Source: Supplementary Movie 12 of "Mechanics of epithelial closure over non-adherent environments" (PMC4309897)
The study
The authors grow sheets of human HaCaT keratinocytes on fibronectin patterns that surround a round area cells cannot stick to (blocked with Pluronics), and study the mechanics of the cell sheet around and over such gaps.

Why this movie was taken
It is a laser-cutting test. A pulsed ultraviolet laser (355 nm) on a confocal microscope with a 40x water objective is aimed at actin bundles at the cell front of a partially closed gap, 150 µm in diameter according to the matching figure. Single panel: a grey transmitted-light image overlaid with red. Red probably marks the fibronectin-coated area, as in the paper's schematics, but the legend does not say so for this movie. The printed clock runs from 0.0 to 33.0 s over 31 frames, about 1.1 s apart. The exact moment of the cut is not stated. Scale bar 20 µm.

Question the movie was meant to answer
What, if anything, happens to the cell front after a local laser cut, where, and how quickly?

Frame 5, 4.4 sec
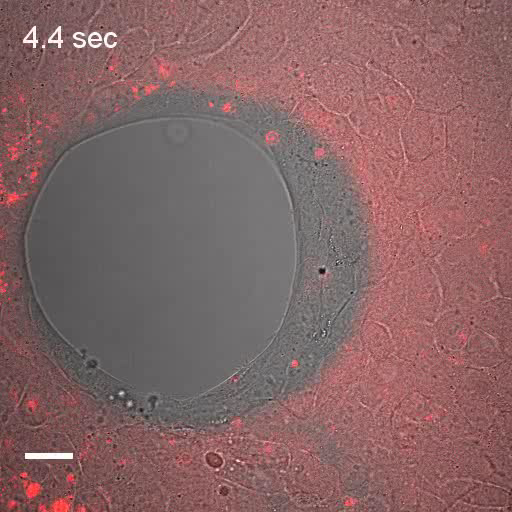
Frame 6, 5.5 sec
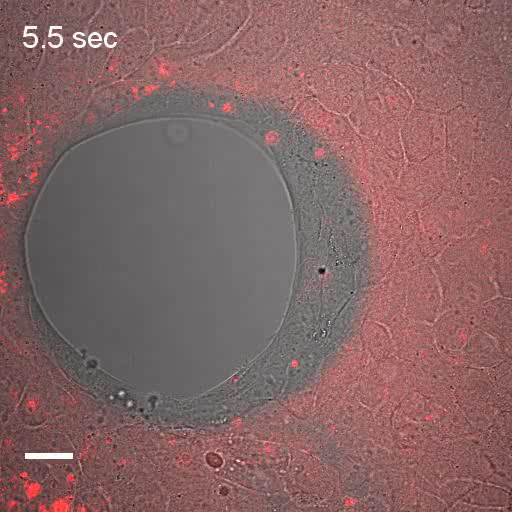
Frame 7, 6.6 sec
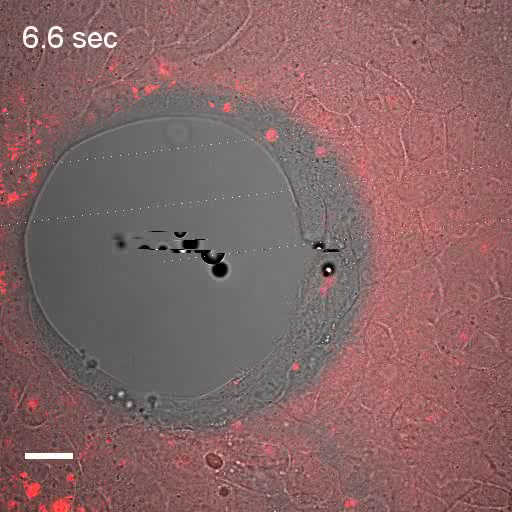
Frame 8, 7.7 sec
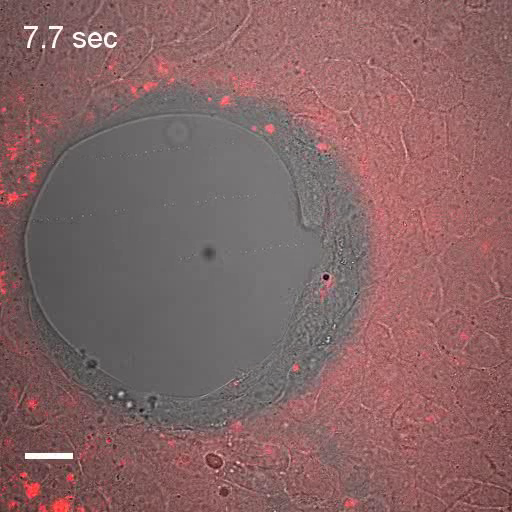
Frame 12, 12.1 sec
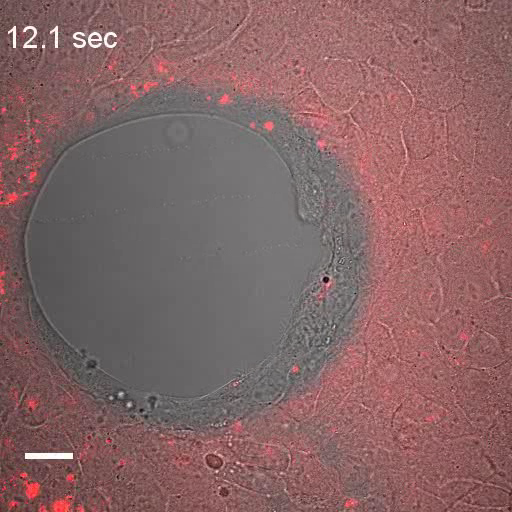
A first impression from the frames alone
Remote suspended tissue responds almost as the first recorded pulses arrive, with the focus change ahead of most of the sideways recoil. Seen: the punctum is a blurred ring through frame 6. In frame 7 it is already a compact spot, but it has shifted only about 1 µm, roughly a quarter of its final travel; the rest follows by frame 8 and after. In frame 7 it lies almost level with the first row of flashes. Inference: if both channels were scanned line by line in one pass, the height or shape change reached nearly 50 µm along the strip within perhaps tens of milliseconds of the first visible flash. That is tighter than the tenth of a second in the notes. An early axial jump followed by slower lateral recoil suggests two processes, such as fast loss of out-of-plane tension or a pressure pulse, then drag-limited retraction along the margin. A red channel acquired in a separate later pass would remove the timing argument, but not the order of focus change before most lateral travel.

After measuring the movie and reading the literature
Tissue far from laser cut moves within milliseconds
In one laser cut of a cell sheet hanging over a gap, a half-scanned image works as a stopwatch and shows tissue about 50-90 micrometres away already shifting sideways within about 10 to 30 thousandths of a second of the first recorded laser flash, while the focus change rests on a single particle and cannot be shown to come first.

Missing tests first: there is one cut, no bubble-only control, no z calibration and no raw metadata. And one test went against the claim: of three red particles measured, only the reader's changes focus. A neighbour equally near the cut moves without changing size, as does a third.

The timing half of the finding stands. Frame 7 is a line-by-line clock. Lines 88-111 have not moved (0.0±0.1 px); from line 112, where the first visible flash lies, tissue above the cut has. This is also a compression boundary, but most sampled blocks just above it were re-coded and still show no shift. Flashes fall once per line, and their spacing implies about 2 ms per line and a laser near 1 kHz (inference from the printed 1.1 s clock). The Methods name a Minilite II, which I know as a roughly 10 Hz laser, so the set-up is unclear. Red and transmitted light share the pass: a red spot at line 106 is still in frame 7 and has jumped by frame 8, while spots below line 112 have moved.

The reader's ring was scanned 30-75 ms after the first flash. It had moved 1.0 µm, 28% of its frame-8 travel or 18% of the final. It was a filled disc, not a compact spot: 35-45% of the radial shrinkage had occurred, or 56-59% by a poor mixture fit. Such a lead, in one particle and with a non-linear measure of height, does not establish an order.

Sideways motion is just as early. Tissue beside the margin, 53-65 µm from the cut, had shifted 0.9 µm within 8-16 ms, and tissue 77-91 µm away shows small steps growing line by line. Because line number mixes time with place, this is not a time course at one point.

Tension release with viscoelastic relaxation fits best: motion is directed away from the cut and persists. The cause is inferred. Pulsing continued throughout the early motion and bubbles are visible, so pressure may contribute, though single laser bubbles last microseconds. Left-rim and lower-left red spots did not move in frame 7, so the response is not field-wide.

The paper states 'immediate relaxation' and shows two images 5.5 s apart (Fig. 6a); Fig. 7 and the supplement contain only the closure model. Two-timescale recoil after 1 kHz, 355 nm cutting is known from fly wing. What is left is a sharper, single-case timing of known behaviour.

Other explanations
1. Two processes, general axial loss first and lateral drag second (about 7%). For: A's shrinkage 35-45% (mixture 56-59%) against 28% of lateral travel. Against: B and C move without changing size; ring shape is a non-linear, uncalibrated measure of z; tissue beside A shows an equally early lateral step.

2. Cavitation or pressure push as the main driver (about 18%). For: bubbles in frame 7, pulsing throughout the early motion, prompt motion at 77-91 µm. Against: displacement persists over a second later and A creeps on; single laser bubbles last microseconds. Untested without a bubble-only control.

3. Codec or display artefact (about 3%). For: onset on a block boundary, flash ghosts in frame 8. Against: re-coded blocks above line 112 show no shift; red and transmitted light agree; frame 5 to 6 null is 0.0 px.

4. Local rotation or deformation of particle A rather than sheet height. Not separable from z motion here; supported by B and C. It is compatible with the best explanation.

5. Red in a later pass: excluded by C. 6. Earlier pulses: unlikely, no shift at lines 88-111. 7. Scan skew: compresses y by about 1 px and cannot fill the interior (inference).

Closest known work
Nearest: PMC10843330 (opened). 1000 Hz, 355 nm cuts in fly wing; recoil needs two relaxations, fast (0.65 s) and slow (about 20 s), modelled as two Kelvin-Voigt elements. Same: fast then slow recoil, same kind of laser. Differs: fly tissue, first point at 0.65 s, nearest bond only. Left as new: onset within about 10-30 ms, at 50-90 µm, in a partly suspended human keratinocyte sheet, in one cut.

PMC8476025 (opened): pulsed-laser bubbles expand and collapse in microseconds and damage fly epithelium around the wound. Same: the pressure rival. Differs: damage zones, not recoil.

PMC8126771 (opened): purse-string cable ablation at a mouse neural gap, under 1 s per frame. Same: cable cut at a gap. Differs: no sub-frame timing.

PMC10366990 (opened): fly embryo recoil protocol; keyword reading found nothing on focus or sub-frame timing.

PMC4309897: source paper.

Millisecond line-scan laser hole-drilling in fly amnioserosa is recalled from memory, not found in the searches and not tested; it would reduce novelty further.

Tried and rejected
- General focus change: came out against; B and C keep their size.
- Separate red pass: rejected by C.
- Flash rows as 10 Hz pulses: rejected; one dot per line, rows overlap in lines 164-169.
- Missed flashes just above line 112: none seen at the four extrapolated places, weak peaks 16-21 grey levels.
- Stage shift: rejected; top and bottom move apart, far lower-left spots stay.
- Lumen-edge radial tracking: usable at -40 to -60 degrees only (1.5-3 px in frame 7, about 6-9 in frame 8), agreeing with A's lateral fraction; one outlier at -40 (frame 8), unreliable nearer the cut.
- Matches with correlation below 0.4, including my earlier -1.2 px at lines 112-115: not used.
- Loose-window shrinkage of B: caused by red background; removed with a tight window.
- Absolute z from the ring: no calibration.

